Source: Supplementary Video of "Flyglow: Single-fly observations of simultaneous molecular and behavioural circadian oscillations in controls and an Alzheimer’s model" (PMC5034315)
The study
The authors developed FLYGLOW, a luminescence imaging assay that records a clock-gene reporter and behaviour together in single adult Drosophila, in controls and in flies expressing the Aβ42 peptide in neurons as an Alzheimer's model.

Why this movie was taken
It is the example recording for the method. Flies carry XLG-luc2, a Period-Luciferase fusion under the period promoter, and eat food containing luciferin; emitted light (white on black) reports the fusion protein, mainly in peripheral tissues, and where the fly is. Flies are housed singly in 5 × 65 mm glass tubes, food at one end and cotton wool at the other, in two rows with tubes vertical in the image. Large grey discs at the tray corners are orientation landmarks. Flies were about 3 weeks old, kept in 12 h light:12 h dark for three days, then filmed in constant darkness at 26 °C from anticipated dusk. Each camera image integrates 5 min; the recording covers 7 days, with the day printed top left. The genotype in each tube is not stated, and the file repeats many frames. No scale bar.

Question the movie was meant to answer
How do the amount and the distribution of light in each tube change, if at all, over the days of recording?

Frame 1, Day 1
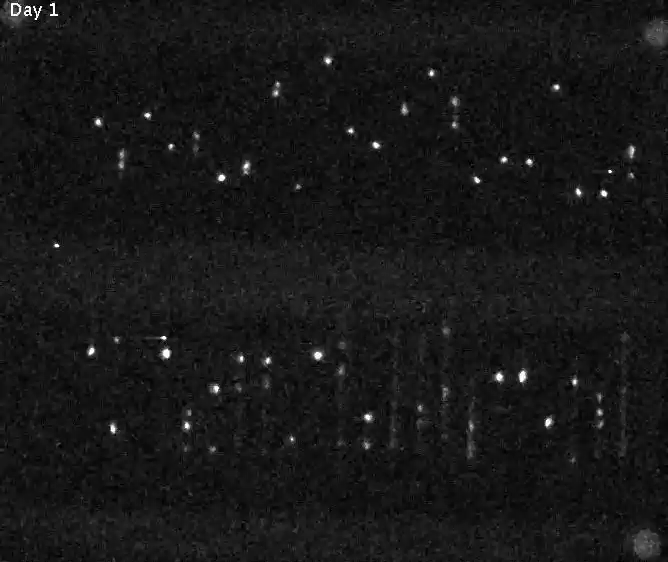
Each tube holds one fly whose cells run a circadian feedback loop: CLOCK and CYCLE switch on *period*, PER protein builds up, enters the nucleus and represses its own transcription, then is degraded, giving a cycle of about 24 h. Here PER carries luciferase, so eaten luciferin is oxidised, using ATP and oxygen, wherever the fusion protein is present, mainly in peripheral tissues rather than the few brain neurons that time locomotion. With no light to reset them, peripheral clocks must keep time, and stay in step across cells, on their own. The experiment asks whether that molecular rhythm and the fly's rest and activity persist together, and whether neuronal Aβ42 disturbs either.

On Day 1 the reporter is working in most flies, and they differ in behaviour. Many stayed put for most of the 5 min exposure, each leaving one compact bright spot. Others paused at two or three places, leaving a chain of spots, and several in the lower row walked much of their tube, spreading their light into a faint streak. A streak's dimness therefore need not mean less PER-luciferase; the tube's summed light is the fairer measure, and it also depends on luciferin intake. Filming starts at anticipated dusk, so the first half of each labelled day is subjective night. One frame cannot show whether the flies' own clocks share that phase, or their genotype.

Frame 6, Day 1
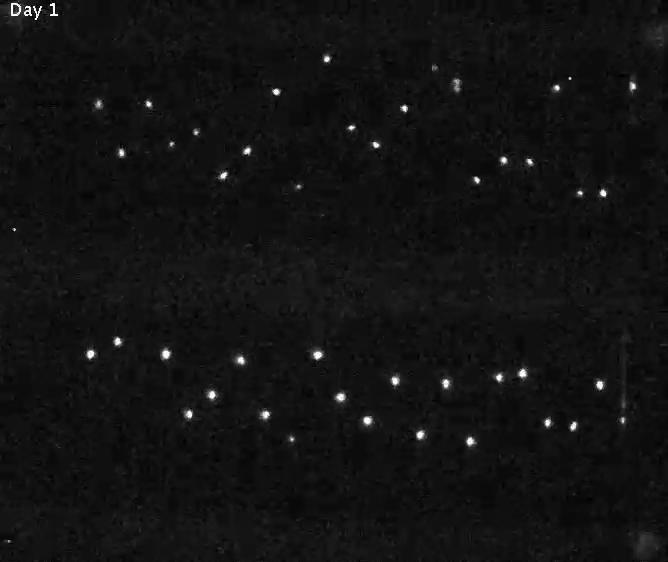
Most of the flies have gone from walking to resting. In the lower row, nearly every fly that had spread its light along the tube now leaves one compact spot, so it stayed within about a body length through the exposure. The fly in the last lower tube is an exception, still leaving a streak that ends in a spot. Several upper-row flies occupy the same places as before, having either stayed or returned.

Such broad settling comes about 25 min after anticipated dusk, so it probably reflects brain clock neurons ending the evening activity bout, though flies calming after being loaded into the dark chamber would look the same. Five minutes' immobility is the usual criterion for fly sleep, but grooming or feeding in place would look similar.

The former walkers look much brighter mainly because their light is no longer spread out; each tube's summed light did not rise, so this is not evidence that PER-luciferase rose. One lower-row fly is compact yet persistently dim, which suggests truly low output, from less reporter or less luciferin eaten.

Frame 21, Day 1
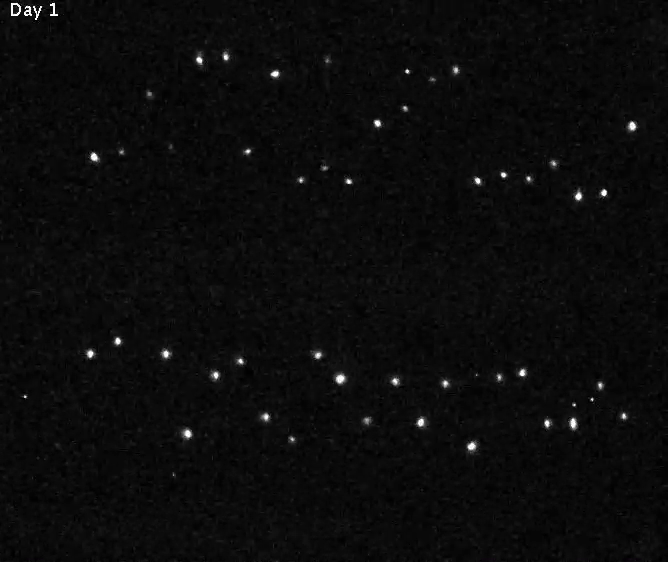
Rest now dominates the lower row, but it is broken by short bouts of walking. Most lower-row flies hold the same places throughout, while a few move a body length or so and stop again. The last lower-tube fly, the earlier exception, has also settled. The upper row is more restless: several flies have moved much of the tube's length, and one splits its light between two widely spaced stops.

Light output is now diverging between flies. Several that stayed put have faded in place, and because their spots remain compact, spreading cannot explain it. Several that relocated shine as brightly as before or brighter. Fading in some tubes and brightening in others argues against a camera change or a shared clock phase alone. Probably resting flies use up the luciferin they have eaten, while active ones feed and replenish it. Posture, which changes how much light escapes the body, could contribute. Feeding is not visible here, so a real fall in PER-luciferase remains possible for the faders.

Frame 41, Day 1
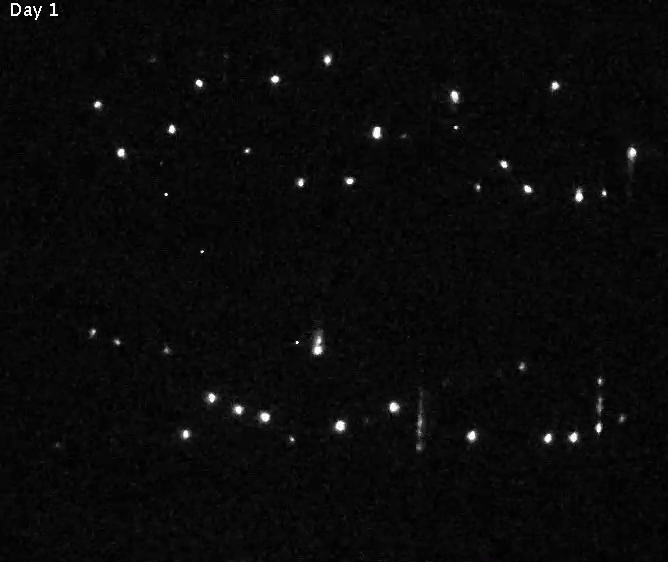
Individual flies now show a sequence: light fades during long rest, then recovers soon after walking. In the lower row, several flies dimmed in place, moved and became bright compact spots again. One left of centre faded for most of the interval, then resumed moving and now shines strongly beside a short trail, only about a body length from where it rested. Flies that stayed put kept fading, some almost to nothing. New PER-luciferase made on the circadian timescale would not be expected to rise so abruptly with a walking bout, so substrate or cofactor supply more likely sets these jumps. Feeding on luciferin remains plausible, but activity may also deliver more oxygen through the tracheae, or posture may expose more light-emitting tissue.

Rest is fragmenting rather than ending: two lower-row flies now leave long streaks, and the last upper-row fly has walked repeatedly, while most others sit still. Bouts are unsynchronised between tubes, as expected if individual sleep need or hunger, besides the clock, times them.

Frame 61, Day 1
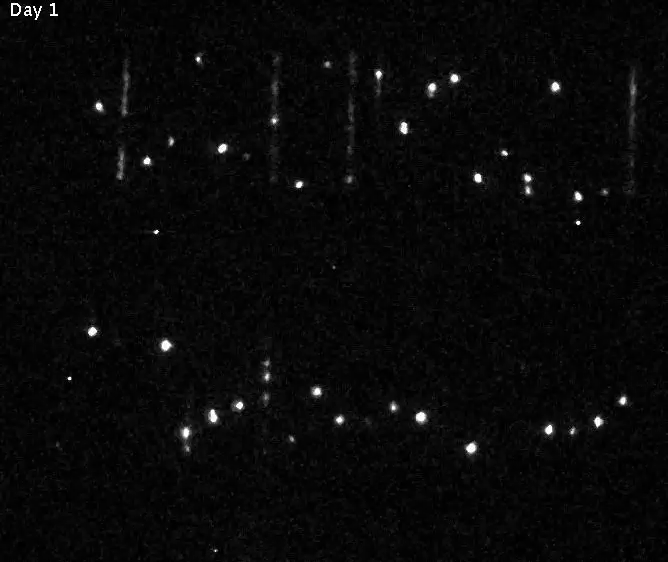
Walking now fills several upper-row tubes, and several nearly dark flies have become bright again. At least four upper-row flies that were faint or undetectable moved along their tubes and then left bright compact spots, and the first and third visible lower-row flies did the same. Two faint lower-row neighbours that did not walk faded out of view. Repetition across so many flies strengthens the idea that activity renews substrate supply, probably by feeding, rather than that each fly suddenly made PER-luciferase.

Beneath these individual jumps both rows brighten together: between about 3 and 5 h after anticipated dusk summed light rises by roughly a third in the upper row and a fifth in the lower. Subjective night is when PER is known to accumulate (PMC3413713), so a slow reporter rise may underlie the jumps, although many meals in the same hours would add up the same way.

One upper-row fly faded, then brightened at almost the same place, near its tube's end. Walking is therefore perhaps not essential; feeding in place or a posture change would do, though a brief trip could have been missed. Four upper-row flies now leave tube-length streaks while the lower row mostly rests.

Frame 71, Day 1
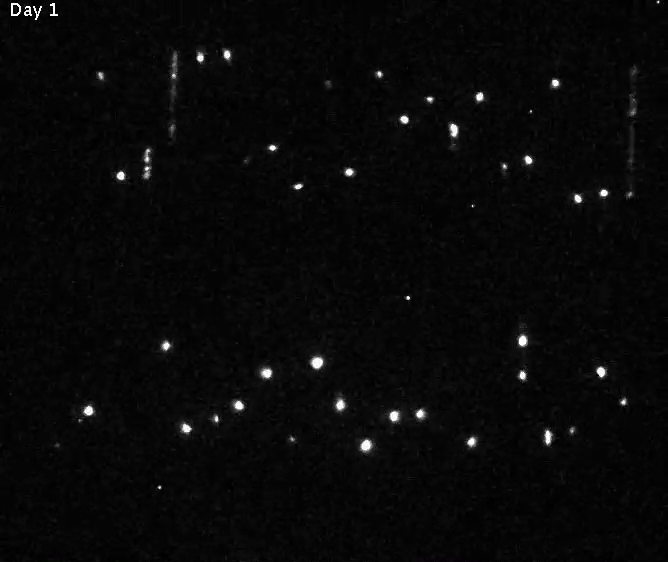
Arousal has moved between tubes. The lower row has passed through a burst of walking and mostly settled again, and three of the four upper-row flies that were leaving tube-length streaks now rest as compact spots. The last upper-row fly paused, then resumed walking. Such staggered bouts probably reflect each fly's own hunger or sleep pressure, with no common clock-timed peak apparent.

Two lower-row flies that were nearly or wholly undetectable became active and now shine brightly, one after walking its whole tube. A dim upper-row fly near the row's end also walked and brightened. Their fading was therefore reversible, which fits a lapse in substrate supply better than loss of PER-luciferase or death. Light was already strong along their walking traces, so feeding cannot be placed before or after walking.

Movement alone is not enough: one lower-row fly shifted slightly yet dimmed, perhaps because it moved without feeding, or turned its brighter tissue away.

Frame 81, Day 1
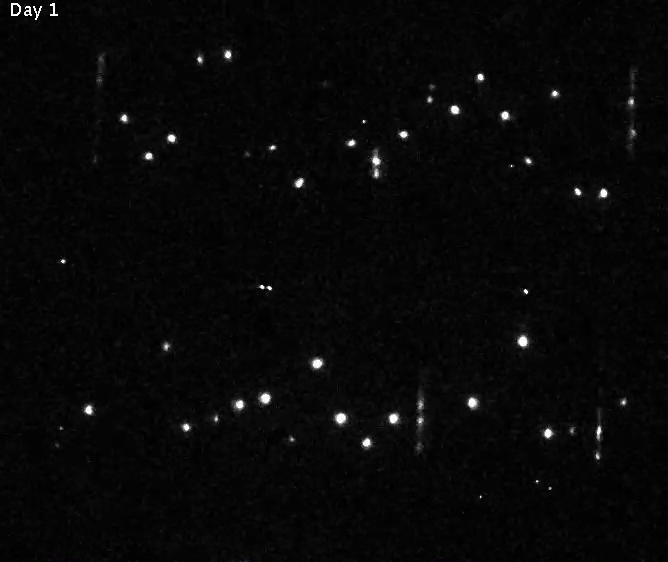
The flies keep alternating between rest and short walking bouts, each on its own schedule. Three upper-row flies near the start of the row have settled into compact spots, while the first is now walking. In the lower row, one fly walked its tube and settled before two others left their places to walk. The last upper-row fly paused and set off again, so its rest remains especially fragmented.

The link between activity and light holds, with limits. A dim fly toward the end of the upper row brightened strongly after relocating, and another brightened and changed orientation almost in place, consistent with feeding or a change in posture. By contrast, a dim mid-row fly split its light between two nearby stops without obvious brightening, so movement alone again seems insufficient. Several stationary flies in both rows continue to fade, probably as luciferin runs down. Such tube-specific changes could mask any slower PER rhythm, which needs summed light over days to assess.

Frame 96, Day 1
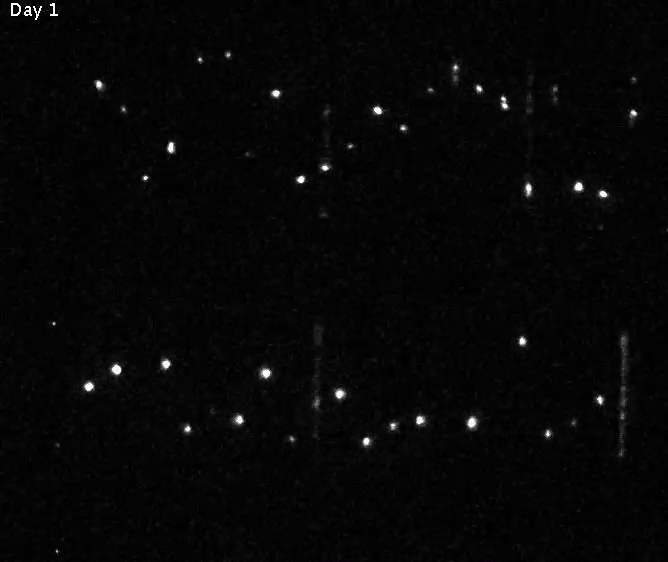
The flies keep renewing their light through short, staggered bouts of activity, now with clear before-and-after cases. In the lower row, the second fly had been undetectable, reappeared leaving a bright trail in the lower part of its tube, then settled brightly higher up. Light returning low in the tube would suit a meal, but which end holds food isn't shown. Its visible neighbour had dimmed in place, then shifted about a body length and brightened. At least three dim upper-row flies also walked and now leave brighter spots, one of them within a streak.

Recovery is not automatic. An upper-row fly near the start of the row relocated yet dimmed, and a formerly bright lower-row fly has faded and begun walking with only weak light so far. Meanwhile the adjacent pair at the upper end of their tubes fade without moving.

Walking passes among lower-row flies, most soon resting again, so individual hunger or sleep pressure probably still sets the timing. Summed upper-row light has fallen by more than a third from its high about 5 h after anticipated dusk. Subjective night is only two-thirds over, early for PER to be falling, so declining luciferin supply is the likelier cause.

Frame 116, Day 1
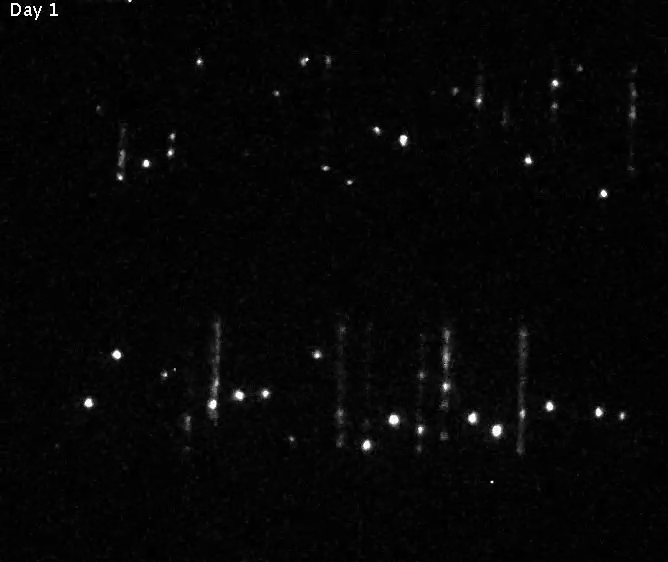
Walking now overlaps across the lower row. At least five of its flies leave long streaks at once, and some stay active instead of soon resting. This weakens my earlier view that bouts are wholly individual. The subjective night has a little over 2 h left, so a clock-driven bout anticipating dawn, which in light-dark cycles is driven by PDF-expressing lateral neurons (PMC2229858), is probably starting. Many upper-row flies still rest, so a disturbance in the lower row remains possible.

Light recovery again accompanies activity: summed light rises by about a third in the lower row while the quieter upper row dims slightly. A PER rise common to all flies would not split by row, so renewed luciferin supply fits better. One lower-row fly was undetectable, reappeared weakly near the lower end of its tube, then rested brightly a little above it, as a meal there would predict. Another brightened before it began long walks, so sustained walking isn't needed. Meanwhile resting flies in both rows faded in place, and the last lower-row fly stopped walking, shone brightly, then dimmed, consistent with luciferin running down.

One mid-row lower fly stays dim and still, losing light far more slowly than its resting neighbours.

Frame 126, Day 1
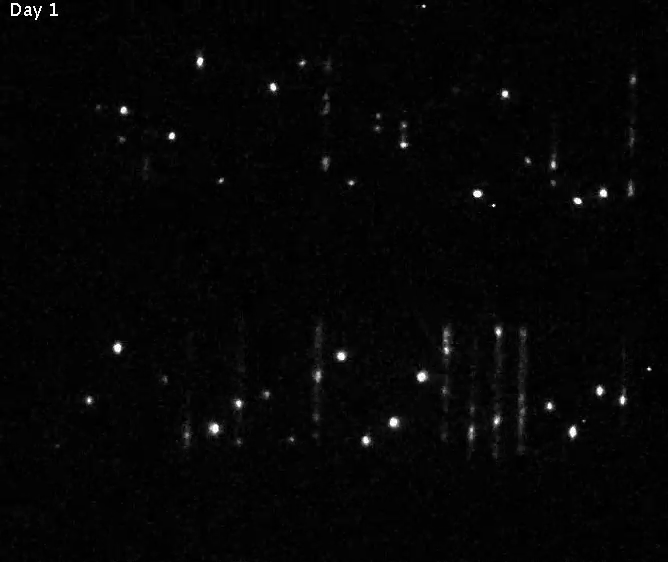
Activity is being sustained in the lower row, though the flies taking part keep changing. Two mid-row flies leave long streaks throughout, and two neighbours join them, so four adjacent tubes now hold walkers; three earlier walkers have settled as bright spots. Continued overlap about 2 h before anticipated dawn fits a clock-driven morning bout better than chance, but this clustering could also reflect a local disturbance or shared genotype. The second lower-row fly walked its tube and settled almost where it began, so an unchanged position need not mean unbroken rest.

Three dim upper-row flies brightened strongly. Two left walking traces before resting brightly partway along their tubes, while another crossed to the opposite end. If feeding renewed their luciferin, light evidently stays high after they leave the food. Meanwhile an upper-row fly toward the row's end and two lower-row flies faded in place, consistent with substrate running down.

The lower row's summed light reaches its highest level so far, about 10 h after anticipated dusk, while the upper row's stays well below its earlier peak. Late-night PER accumulation could contribute in the active row, but the mismatch between rows suggests that activity and intake shape the total.

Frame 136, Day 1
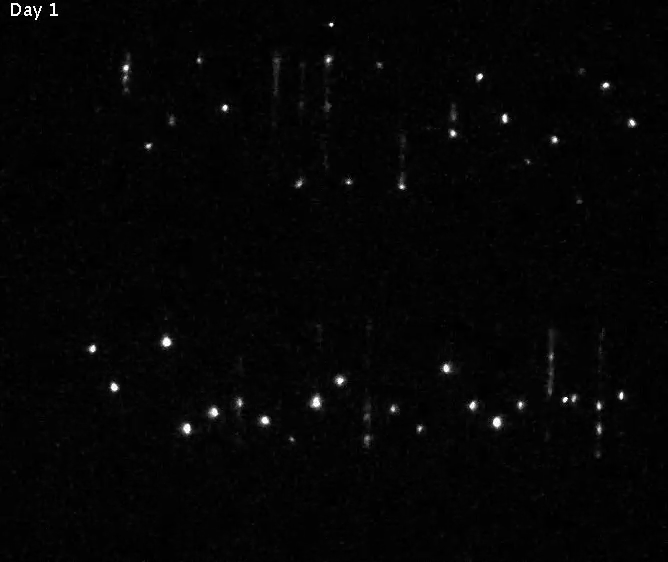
Activity has passed from the lower row's cluster to flies in both rows. All four adjacent lower-row walkers settled into compact spots, while three others there now leave long streaks. The upper row went through its own burst, with about eight flies walking at once, then largely quietened before several resumed. This makes a disturbance or genotype confined to the lower row less likely; with anticipated dawn less than an hour away, a clock-driven morning bout broken by individual rests fits better. The last upper-row fly stops for this exposure, but it has changed place between successive samples, so its rests remain brief.

Three lower-row flies recovered from dim to bright, one after walking its tube. A barely detectable upper-row fly walked, shone at its lower tube end, then brightened again higher up, as a meal followed by departure would predict. One bright mid-row lower fly faded while resting, then moved and remained dim, so waking had not yet restored its substrate. The weak fly nearby still has not moved and has lost over a third of its light since the start, in a slow, smooth decline unlike the fade-and-rebound of its neighbours. It is probably not feeding, and may be dying or dead.

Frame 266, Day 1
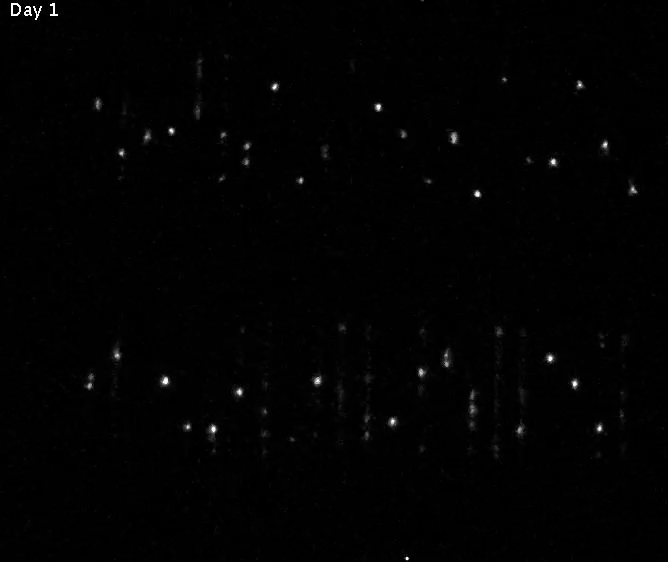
This interval spans the first subjective day, and the flies' summed light falls by about half before turning up again. It drops in both rows after anticipated dawn, bottoms about 5 to 7 h later, and climbs before dusk. PER is known to accumulate at night and to be degraded in early morning (PMC3413713), so the shared fall probably marks clearance of PER-luciferase in peripheral cells; even many compact spots are dimmer, so spreading is not the cause. Lower luciferin intake could contribute. The first two lower-row flies dimmed while resting, walked, then shone brightly again, so supply still matters.

Lower-row walking starts at about ten flies around anticipated dawn, stays substantial, then builds to about thirteen at once shortly before anticipated dusk. That is an evening peak timed by brain clock neurons without light. The upper row mostly returns to compact spots, so its locomotor program is weaker, or a lower-row disturbance or genotype effect remains possible.

The weak mid-row fly never moves while its neighbours walk, and its glow halves about every 12 h with no daily upswing, as expected of a fly that is dead or no longer feeding.

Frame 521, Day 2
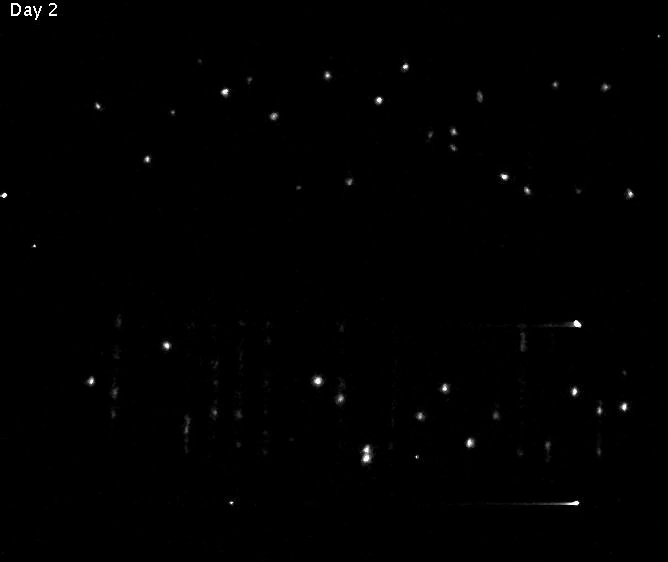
The flies now show their first clearly shared daily pattern. Around the change to Day 2, nearly every lower-row fly stops walking and glows as a strong compact spot. Days change at anticipated dusk, so this consolidated rest falls in subjective night, when PER is known to accumulate. Summed light peaks in both rows about 5 h into it, then falls by more than half to a low in the first half of subjective day, even among compact spots. The free-running clock raising and then clearing PER-luciferase is the probable cause. So luciferin supply alone no longer seems sufficient to explain the light, although synchronized feeding could contribute.

Walking spreads to about nine lower-row tubes just before anticipated dawn, a morning bout; a quieter spell follows, and walking is now building again toward evening. Upper-row flies share the light cycle fully, but their rest and walking are less unified, and most are still now while the lower row walks.

The weak mid-row fly stays fixed and has faded almost to nothing, straight through the night when its neighbours brightened, so it lacks their rhythm and is probably dead. The sharp horizontal streaks are sensor artefacts, not walks.

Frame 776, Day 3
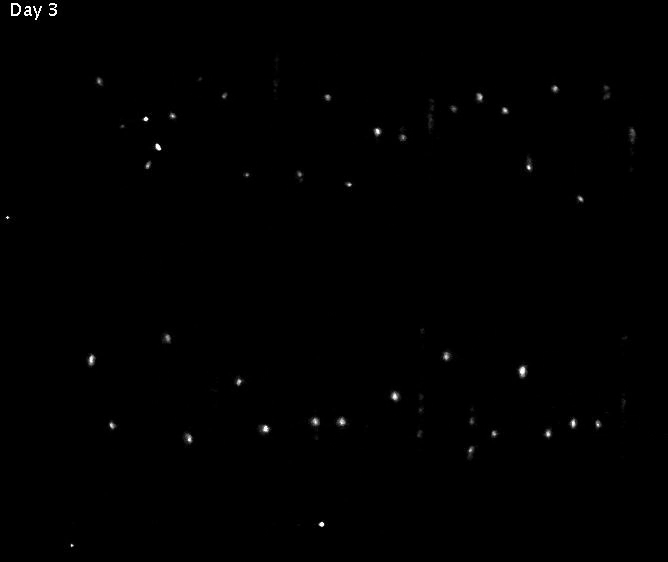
The flies have repeated their daily program in constant darkness. Walking spread through most of the lower row and several upper-row tubes late in Day 2, about 2 h before anticipated dusk, then gave way to compact, mostly bright spots early in Day 3. Lower-row walking returned around 10 h into Day 3, before anticipated dawn, and many of those flies are now quiet again. Two bouts a day, with the present lull 4 to 5 h into subjective day, match a morning peak, siesta and evening peak kept by a free-running brain clock.

Summed light in both rows peaked soon after the label changed and has fallen to about half, and several lower-row flies resting compactly glow less, so spread light alone cannot explain the drop. PER-luciferase is probably being degraded after its nightly accumulation. Yet the peak came some 3 to 4 h earlier relative to dusk than on Day 2, and some early resting spots were already dim, so luciferin supply or a short peripheral period may also act.

The last upper-row fly keeps walking even during the shared rest, suggesting poorly consolidated sleep. The motionless mid-row fly now gives no light at all, its smooth two-day fade complete.

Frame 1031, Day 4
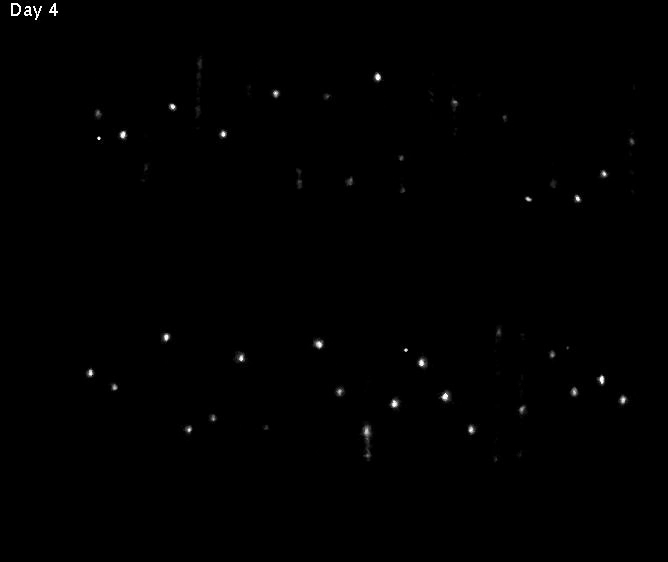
The flies are cycling between rest and activity twice per day. Late in Day 3 about a dozen lower-row flies walked, then nearly all settled early in Day 4, the third such transition at the day change. A smaller bout followed about 10 h into Day 4, and most now rest again, 2 h into subjective day. These are probably the evening and morning peaks timed by brain clock neurons. Upper-row flies remain less synchronized.

Light still rises and falls about once a day in both rows, but its timing has shifted: it peaked about the label change and reached its low late in subjective night, when PER should be high, then began recovering around anticipated dawn, after the morning bout. Several lower-row spots that were dim then are strong again. This weakens my earlier reading that one nightly PER-luciferase rise explains the bright rest; feeding during active phases probably adds its own rise, or the peripheral rhythm runs short of 24 h.

A mid-row lower fly that had gone dark walked and now glows strongly near one tube end, so it was alive, unlike the motionless fly nearby, which stays dark. The last upper-row fly pauses compactly at times but changes place in most 20-minute samples, by night and by day alike.

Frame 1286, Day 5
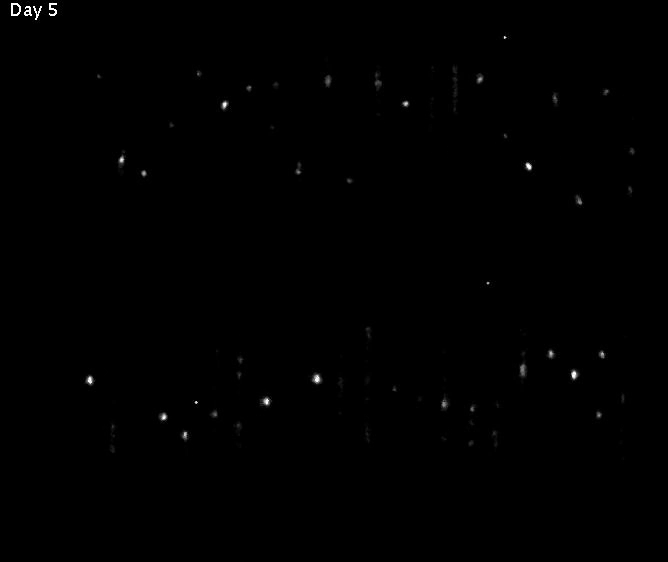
The flies kept their rest and activity program through a fourth consecutive day change, so brain timekeeping has lasted without light. A dozen or more lower-row flies walked late in Day 4, most rested as compact spots early in Day 5, and about eight now leave streaks or chains of stops, about an hour before anticipated dawn, as in the morning bout of Day 4. The lower row's evening peak now comes over 3 h before the label changes, against about 2 h on Day 2, as a free-running period slightly under 24 h would produce.

Upper-row light peaked late in Day 4, while many of those flies were also moving between places, and fell by about half during the first 7 h of Day 5, although many stayed compact. A fall through subjective night is the opposite of what PER-luciferase should do in a clock still aligned with the old dusk. Peripheral clocks running faster than the behavioural one could explain it, as could luciferin depletion during rest after an evening of feeding. The first lower-row fly dimmed and brightened again, so individual supply still adds jumps.

The last upper-row fly kept relocating through the day change, with no clear daily rest.

